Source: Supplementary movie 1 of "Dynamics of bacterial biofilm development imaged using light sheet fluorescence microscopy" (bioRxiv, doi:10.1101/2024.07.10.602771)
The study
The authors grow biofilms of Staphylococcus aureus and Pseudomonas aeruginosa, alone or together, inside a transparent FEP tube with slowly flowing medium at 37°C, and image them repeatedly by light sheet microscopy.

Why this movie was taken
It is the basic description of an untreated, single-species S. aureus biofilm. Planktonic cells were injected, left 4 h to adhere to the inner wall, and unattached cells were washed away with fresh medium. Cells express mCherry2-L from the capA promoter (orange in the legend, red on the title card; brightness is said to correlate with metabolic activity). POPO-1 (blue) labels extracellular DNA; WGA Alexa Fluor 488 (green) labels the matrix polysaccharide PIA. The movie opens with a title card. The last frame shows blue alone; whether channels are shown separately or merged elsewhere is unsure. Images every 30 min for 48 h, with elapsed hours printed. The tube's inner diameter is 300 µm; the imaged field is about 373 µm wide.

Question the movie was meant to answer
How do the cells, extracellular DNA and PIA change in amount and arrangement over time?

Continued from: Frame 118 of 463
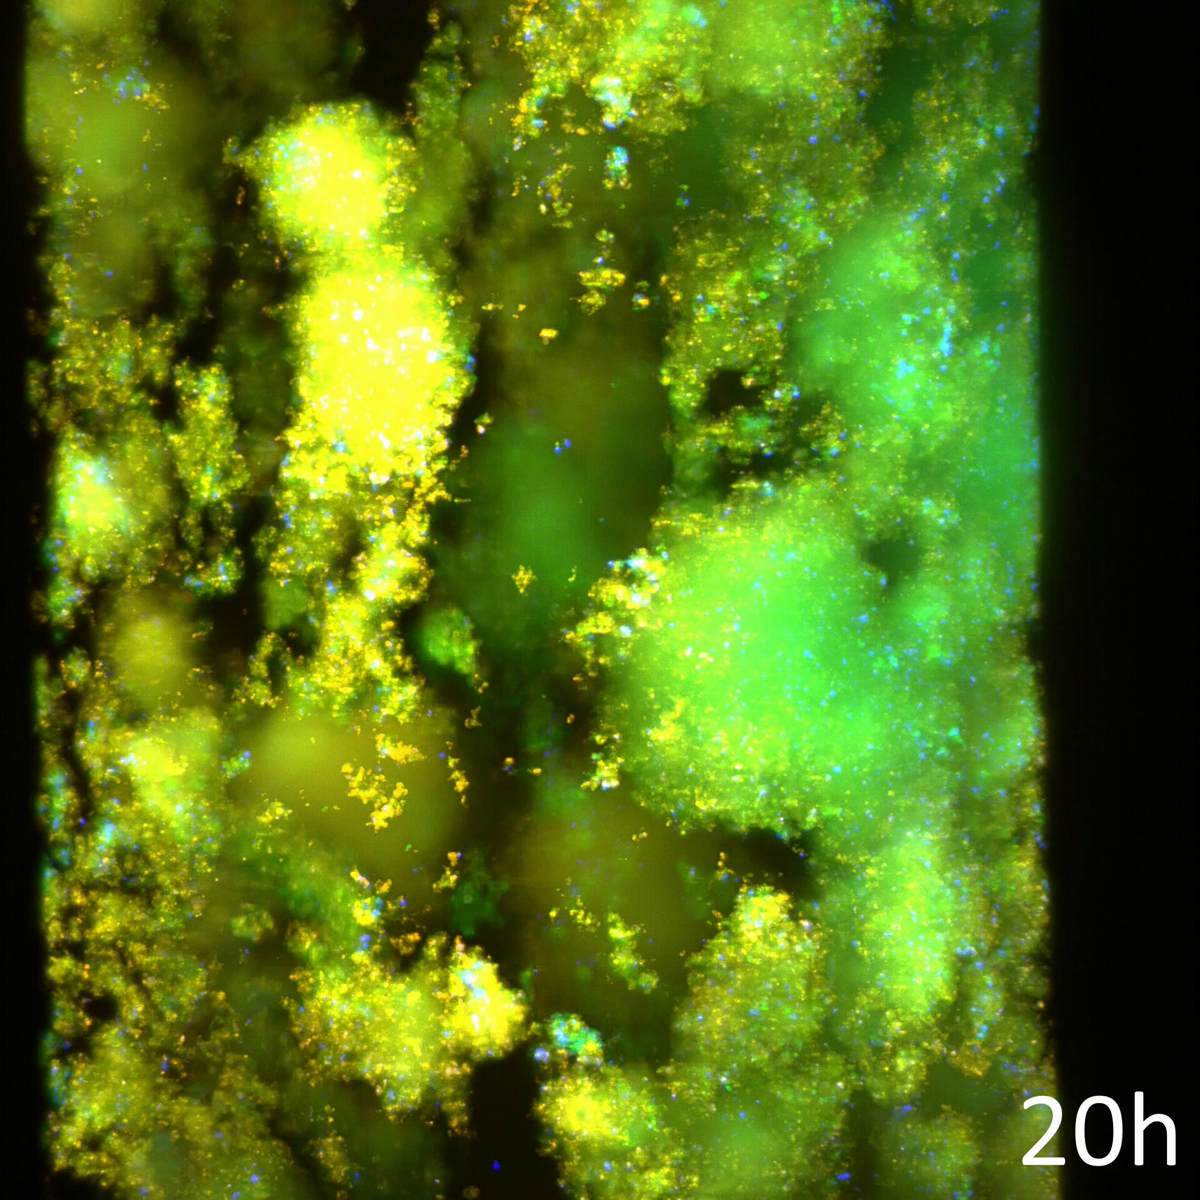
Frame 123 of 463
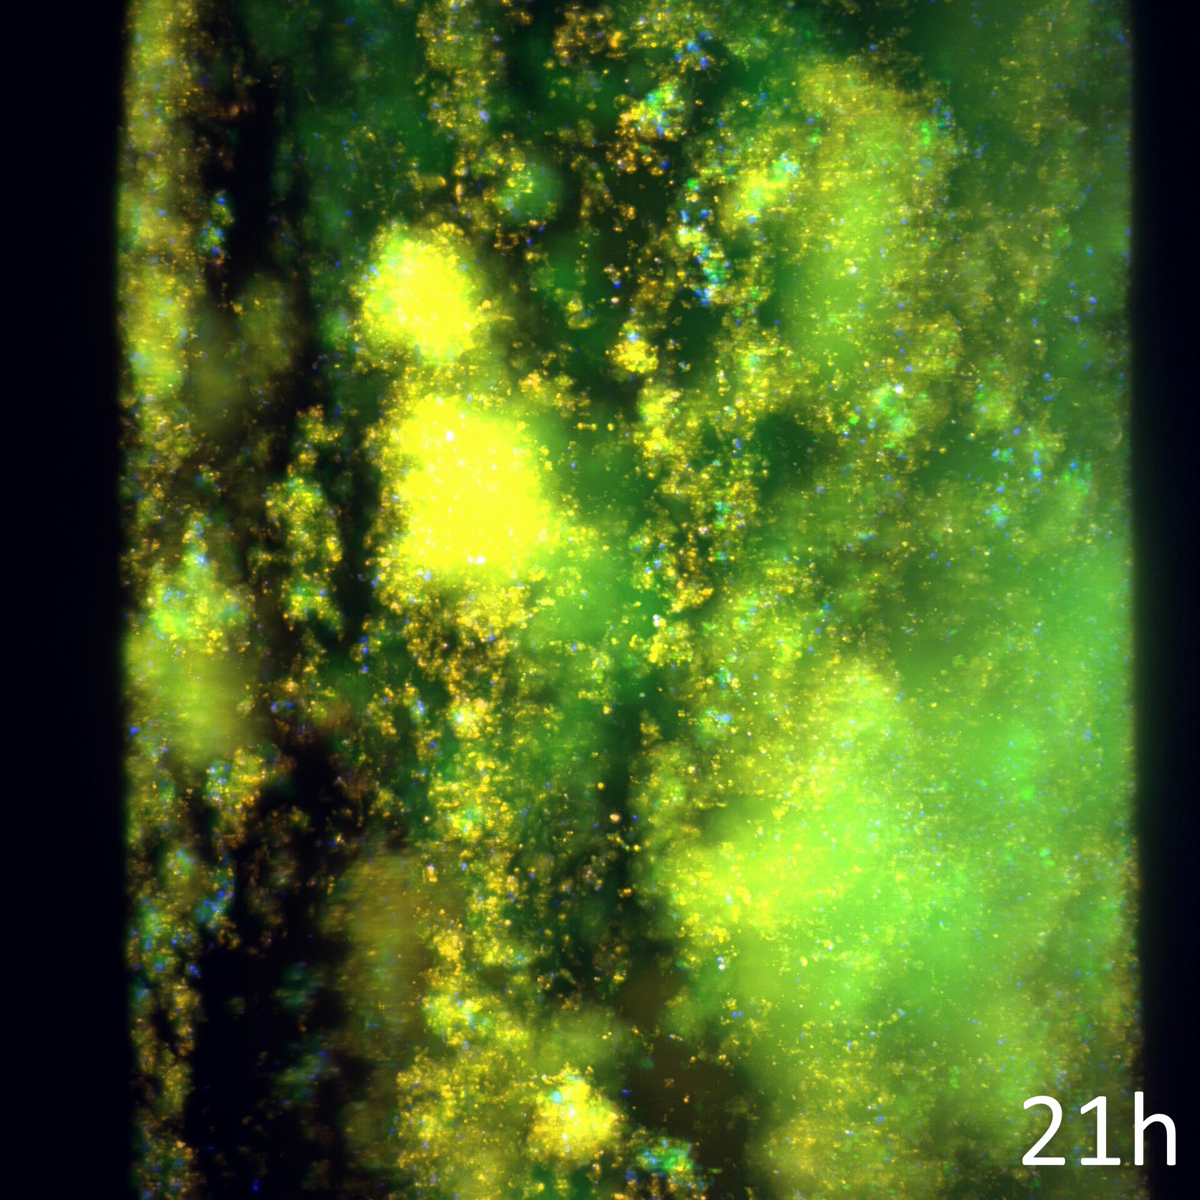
The biofilm loosens again: weakly bound biomass redistributes while well-anchored colonies hold. Once the whole-tube shift and refocus at the start of the interval are discounted, the colonies barely move at first. Then, in one step, the large WGA-rich mass loses its compact border and spreads along the tube axis, filling the gap beside it. Loose mCherry2-L-positive cells and diffuse WGA now occupy the formerly open channel, while biomass near the opposite wall thins. The paired towers stay put with bright cores but smaller outlines and a wider gap between them, as if shedding their fringes.

This fourth abrupt event again comes about five hours after the previous one. A recurring flow disturbance acting on a weakly cross-linked matrix is therefore likely. Active dispersal by secreted proteases, nucleases or surfactant-like phenol-soluble modulins could weaken the matrix but would not by itself keep such regular time, and a change in imaged depth may exaggerate the loss.

POPO-1 remains largely punctate, giving no sign of a lysis burst; the dark level outside the tube changes at the refocus, so faint haze cannot be compared across it.

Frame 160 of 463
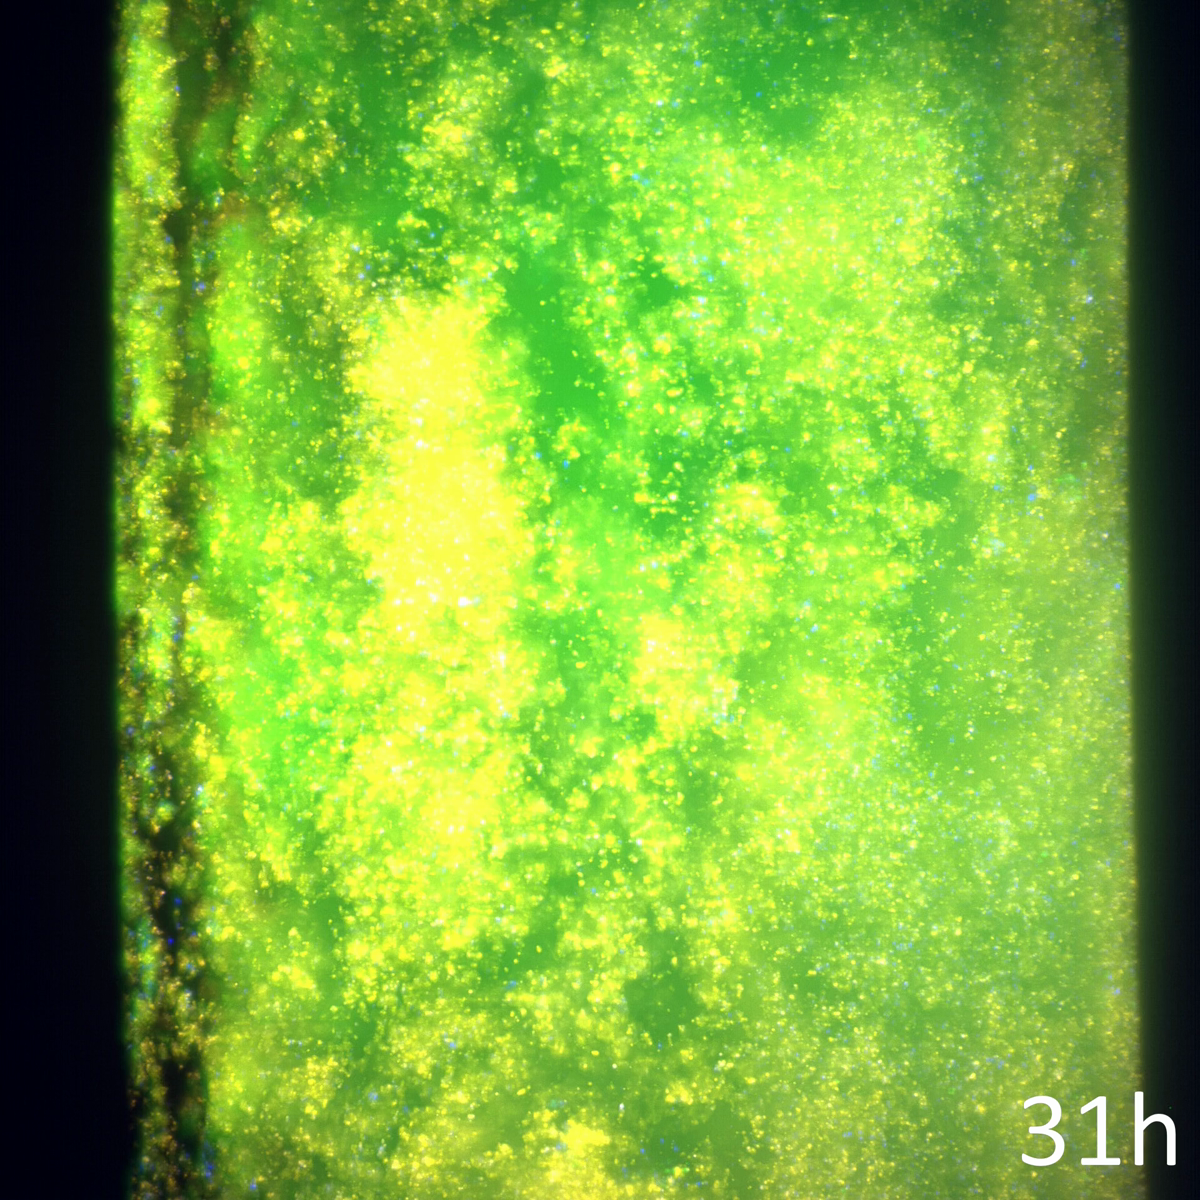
The biofilm is changing from separate towers into an almost continuous, matrix-rich layer. From 21 to 26 h, anchored colonies grow in place: the paired towers expand until the gap between them closes, and mCherry2-L brightens even between colonies, fitting division plus continued reporter accumulation. The gain slows from about 10% to 2% per half hour, so the reporter approaches a plateau. In one step near 27 h the large mass loses its outline, and clustered cells fill in below the fused towers. This is too fast for division, and it falls about 5.5 h after the last rearrangement, so another flow disturbance probably spread loosened biomass or brought some from upstream, although a change in imaged depth may contribute.

From 28 to 31 h, WGA intensifies between cell clusters while mCherry2-L stays nearly level, as expected if PIA were accumulating or being released, though cell walls, unbound lectin and scattered light could add to this haze. POPO-1 puncta become hard to see against it, but the underlying POPO-1 signal rises slowly rather than falling, so masking, not loss of DNA, hides them. Only a narrow strip beside one wall remains sparsely filled, perhaps a residual flow path.

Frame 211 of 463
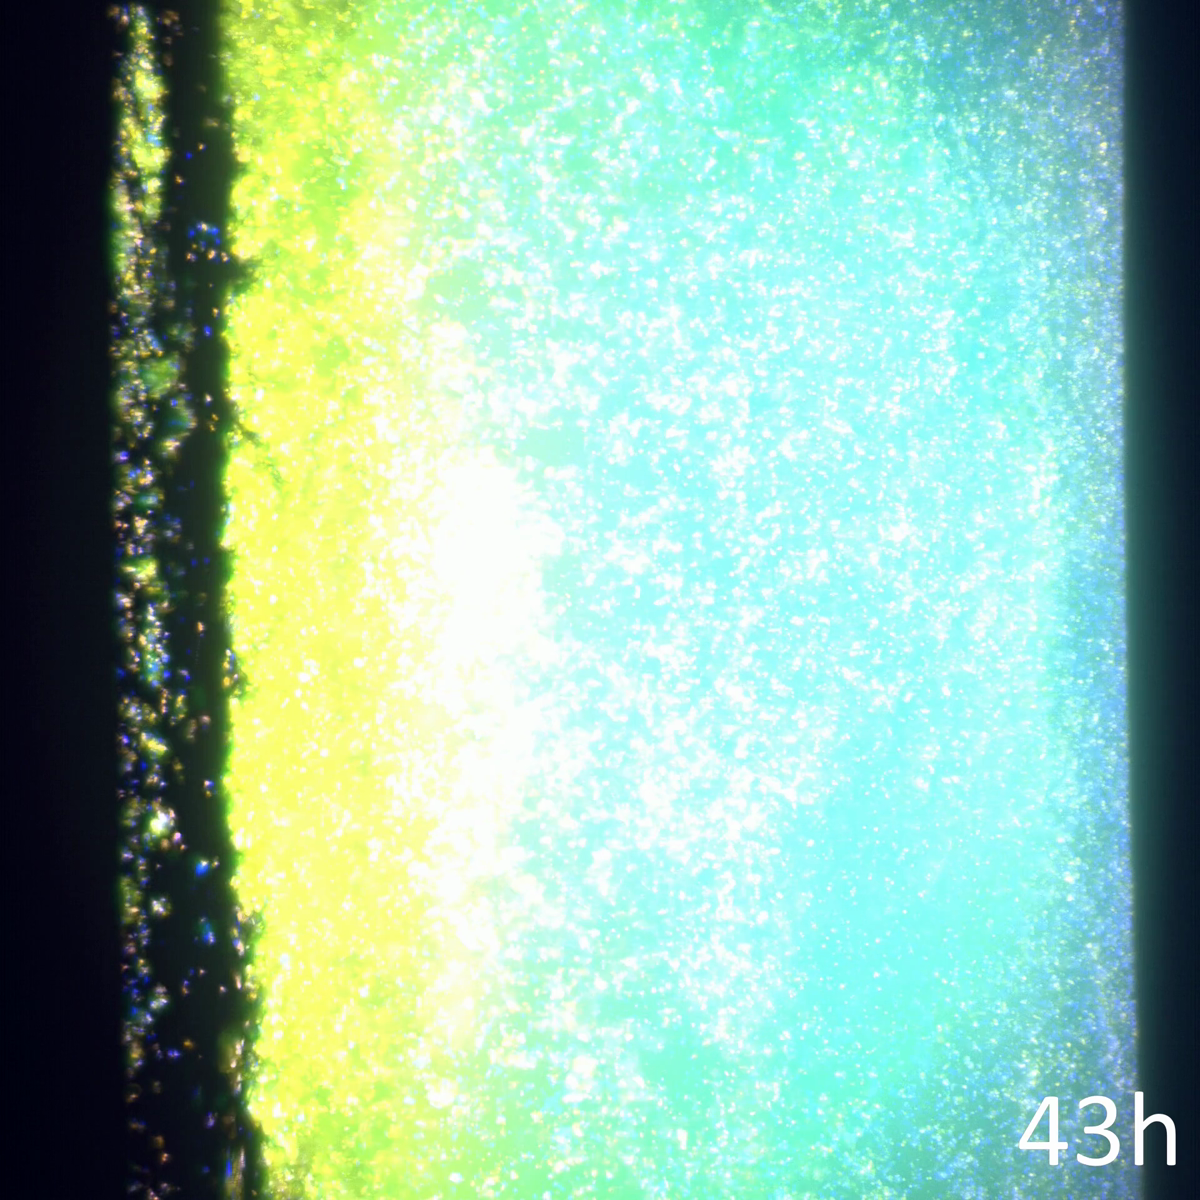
The biofilm first packs the tube with cells, then splits into a DNA-rich bulk and a cleared channel beside one wall. From 31 to 39 h, mCherry2-L- and WGA-positive clusters fill the sparse strip and merge with the fused towers, partly in abrupt steps near 33, 35 and 37-38 h, fitting capture of displaced biomass as well as growth. The residual flow path I suggested at 31 h therefore did not stay open.

Near 41 h the same strip changes from densely filled to sparse in a single step, and by 43 h it is nearly empty, with a sharp edge and only a thin layer left on the wall. Narrowing of the lumen probably raised shear until a flow disturbance peeled away the weakest material, though the bulk may also have shifted or contracted.

Diffuse POPO-1 rises throughout, by about 2-5% per half hour to 41 h, and then fastest from 41 to 43 h, mainly away from the channel. Lysis of starved cells could release this DNA, while cells beside the flow stay mCherry2-L-rich and DNA-poor; retained or permeable cells, and out-of-focus light, may add to it. Puncta with all three labels show that cells persist within the DNA-rich region.

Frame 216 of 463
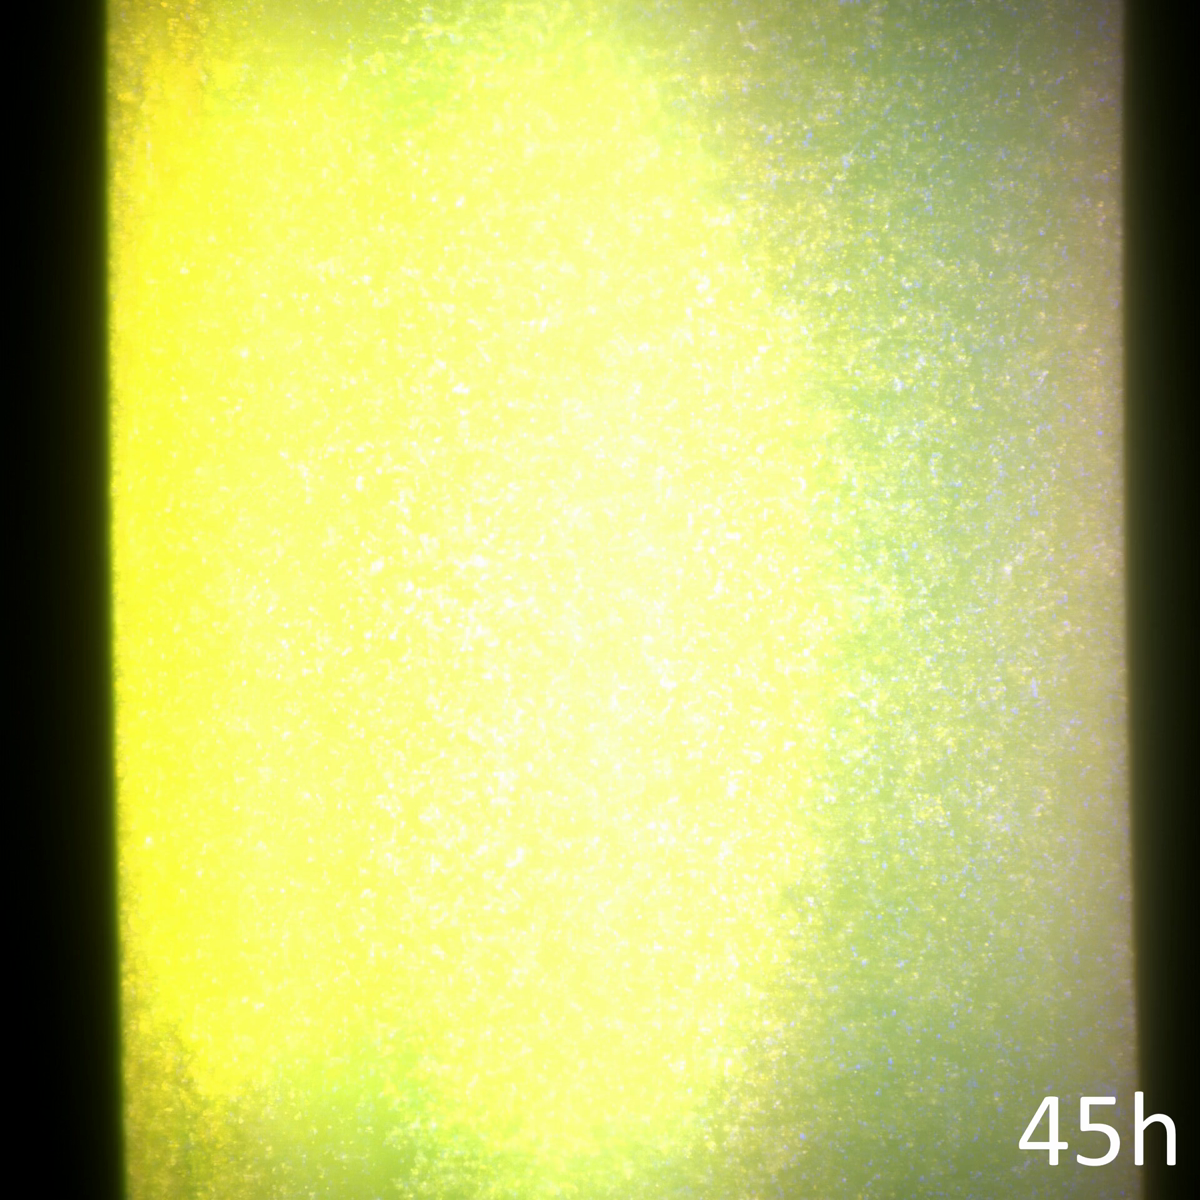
The biofilm's split into a DNA-rich bulk and an open channel is lost, and cell- and matrix-rich biomass fills the tube. The first view at 44 h repeats the 43 h image, so it says nothing about how firmly the bulk is attached. In the next image the channel has closed and none of the earlier puncta can be matched, so the imaged biomass has been replaced, displaced or viewed at another depth. Division cannot do this so fast; the loosened bulk probably slid or expanded sideways, or biomass arrived from upstream. The dark level outside the tube also resets here, which suggests that imaging was restarted, so more time may have passed than the clock implies.

Between this hazy image and 45 h the biomass barely moves: the same puncta persist while mCherry2-L rises more than threefold and WGA nearly twofold, almost uniformly across the field. So uniform a gain in stationary cells is too fast for reporter synthesis and is probably mainly optical.

POPO-1 falls by about a quarter at closure and a further seventh by 45 h. Displacement or washout of DNA-rich material is likely, but the restart prevents a firm comparison. The DNA-rich bulk beside an open channel was therefore not a settled end structure.

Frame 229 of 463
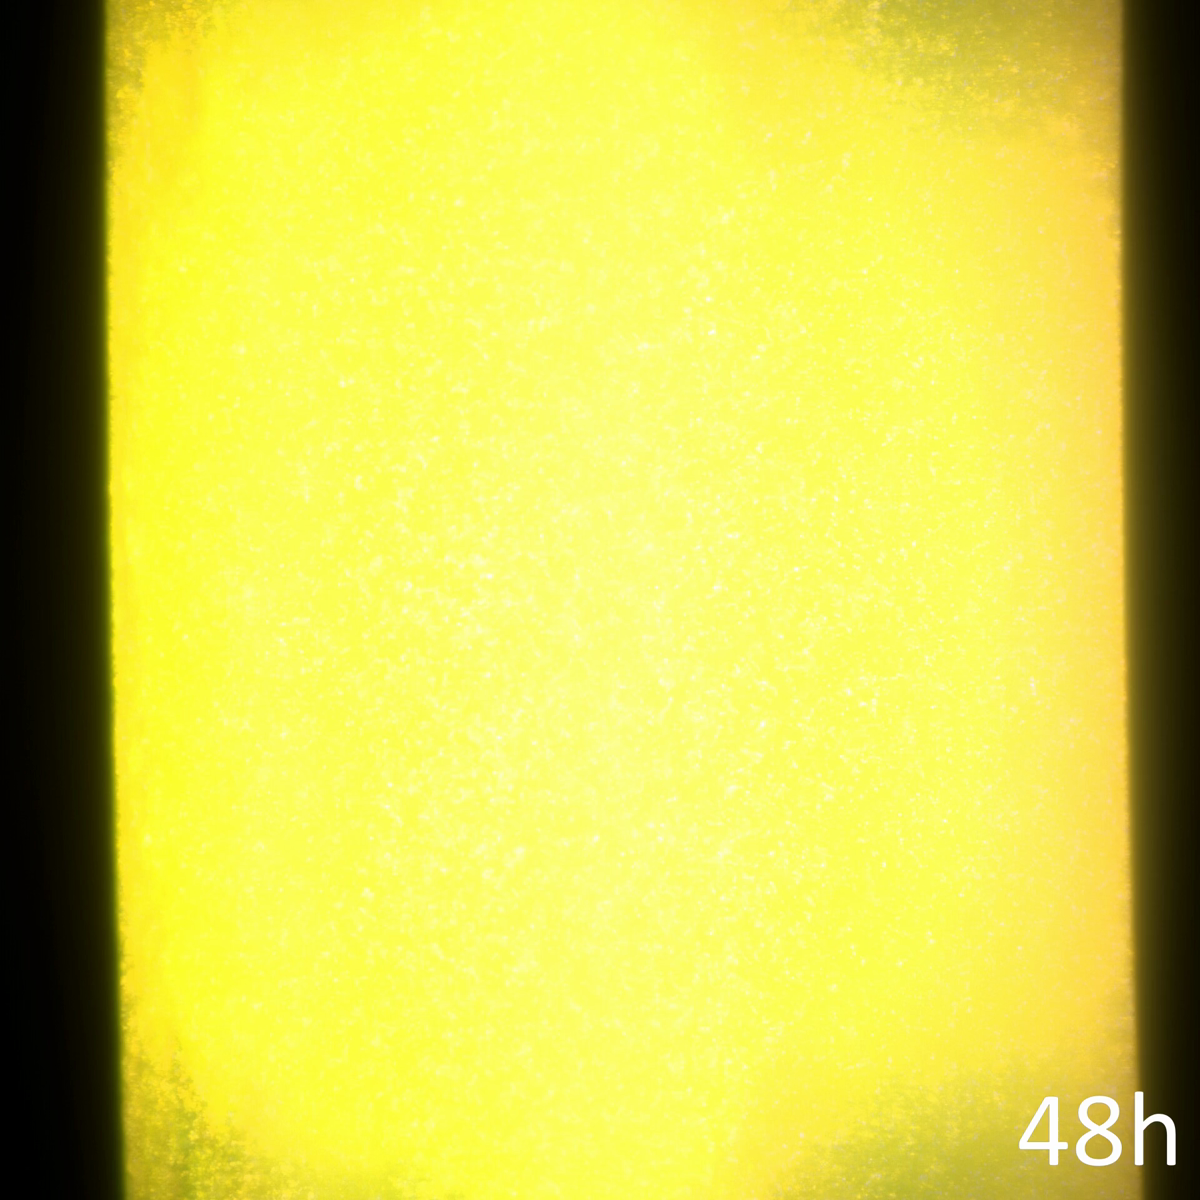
The biofilm has settled into a stationary mass of cells and matrix that fills the tube, and it now changes in signal rather than position. mCherry2-L rises by about 40% in the first step after 45 h, most visibly beside the far wall where WGA was already present, then stays nearly level to 48 h. Puncta keep their places throughout, so cells are not streaming in. Residual growth, reporter accumulation or better mCherry maturation could explain part of the gain, but illumination or focus may still be settling, and near saturation a modest rise looks abrupt. The dimmer corners keep nearly the same shape, which suggests uneven illumination rather than inactive cells.

POPO-1 declines by about a third, in puncta and haze alike, and diffuse DNA does not return. Because the biomass is still, the loss is not transport of cells. Slow nuclease digestion or washout of soluble DNA is plausible, but so even a fall could also be bleaching or dilution of the dye. Near saturation, neither cell activity nor PIA per cell can be judged here.

